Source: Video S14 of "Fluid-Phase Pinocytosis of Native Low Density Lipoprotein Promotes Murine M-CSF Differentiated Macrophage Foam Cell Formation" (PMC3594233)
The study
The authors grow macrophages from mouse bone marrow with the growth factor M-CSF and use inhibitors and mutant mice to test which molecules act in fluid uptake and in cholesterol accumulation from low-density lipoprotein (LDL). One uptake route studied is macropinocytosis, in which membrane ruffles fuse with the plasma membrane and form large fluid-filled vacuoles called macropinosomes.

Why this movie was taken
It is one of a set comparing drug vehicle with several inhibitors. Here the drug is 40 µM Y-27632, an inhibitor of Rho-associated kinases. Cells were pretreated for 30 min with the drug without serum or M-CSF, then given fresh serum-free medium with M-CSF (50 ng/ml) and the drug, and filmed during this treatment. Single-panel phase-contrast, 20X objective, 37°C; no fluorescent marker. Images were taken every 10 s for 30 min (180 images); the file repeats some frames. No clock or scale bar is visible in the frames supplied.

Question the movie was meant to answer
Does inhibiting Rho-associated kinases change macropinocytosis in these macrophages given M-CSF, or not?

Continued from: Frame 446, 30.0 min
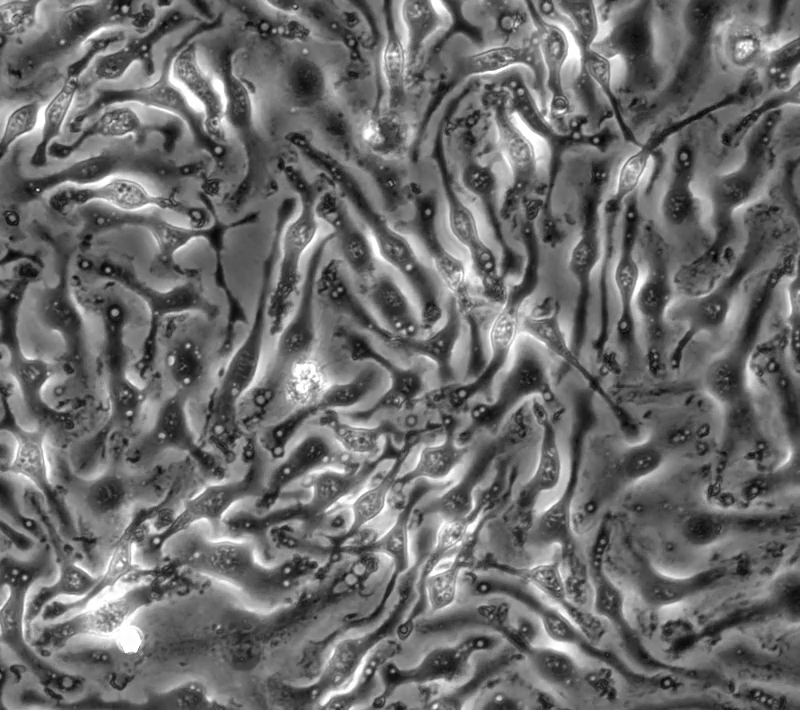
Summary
In these macrophages, CSF1R signalling is known to drive actin assembly through PI3K and Rac, folding membrane into ruffles; some seal around medium as macropinosomes. ROCK mainly promotes myosin contraction and, through LIM kinase, actin filament stability. With Y-27632 present, ruffles turned over throughout, mostly at process tips. Beside the lower-middle spindle cell, a fold became a smooth vacuole by 4.4 min and lost about 30% of its diameter by 9.8 min. Next to the collapsed cell, a sheet curled into a ring by 8.8 min that persisted, smaller, to 12.7 min. Further probable closures followed near the centre by 14.5 and 16.5 min, in the lower middle by 21.1 and 27.6 min, and below the collapsed cell at 29.1 to 30.0 min. A ruffle that broke down at 22.7 to 23.1 min regathered into a small vacuole by 24.3 min. Most cells stayed elongated. Several became compact, while one collapsed within the first minutes and never respread. Macropinocytosis therefore appears to continue, with shape control varying between cells.

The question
This movie answers partly. Full ROCK activity does not seem essential for ruffling or probable macropinosome closure: the sequences at 2.2 to 4.4 min, 7.3 to 12.7 min, 10.6 to 14.5 min and 19.6 to 22.1 min show folds giving way to persistent, rounded vacuoles, and ruffles remain at 30.0 min. It cannot show whether uptake is slower, or vacuoles smaller or fewer. The study's vehicle movie (S9) also shows ruffling cells with vacuoles, but its field is more crowded, has many rounded cells and loses focus for part of the run, so it does not give a fair count against this one. Another vehicle movie (S5) contains many elongated cells, so elongation alone is no sign of ROCK inhibition. Without frames before M-CSF, this movie cannot show how much ruffling M-CSF caused. Phase contrast does not prove sealing or fluid uptake, and nothing here measures how completely ROCK was inhibited.

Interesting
First, uptake recurs at the same places. One long central cell's tip was quiet by 13.6 min, ruffled again by 15.0 min and held a smooth vacuole by 16.5 min. One broad cell in the lower middle gained new vacuoles at the same margin by about 3, 13, 21 and 27.6 min. Such sites may be excitable patches that concentrate PI3K or Rac activity. I am confident of the recurrence, but not of the mechanism. Imaging PIP3 and Rac reporters, with acute PI3K inhibition, would test it.

Second, some cells shorten and become compact despite the inhibitor, and one flattens and lengthens again from 28.8 min. Residual ROCK, another myosin-activating kinase or changing adhesion could explain this. The shape changes are clear; their cause is not. Staining phosphorylated myosin light chain, adding blebbistatin and imaging adhesions would separate these.

Third, one central cell collapsed by 6.7 min and was still knobbly at 30.0 min while its neighbours stayed spread. Stress or death is likelier than division, with low confidence. Annexin V, a membrane-impermeant dye, longer filming and comparison with vehicle would show its fate and any link to the drug.

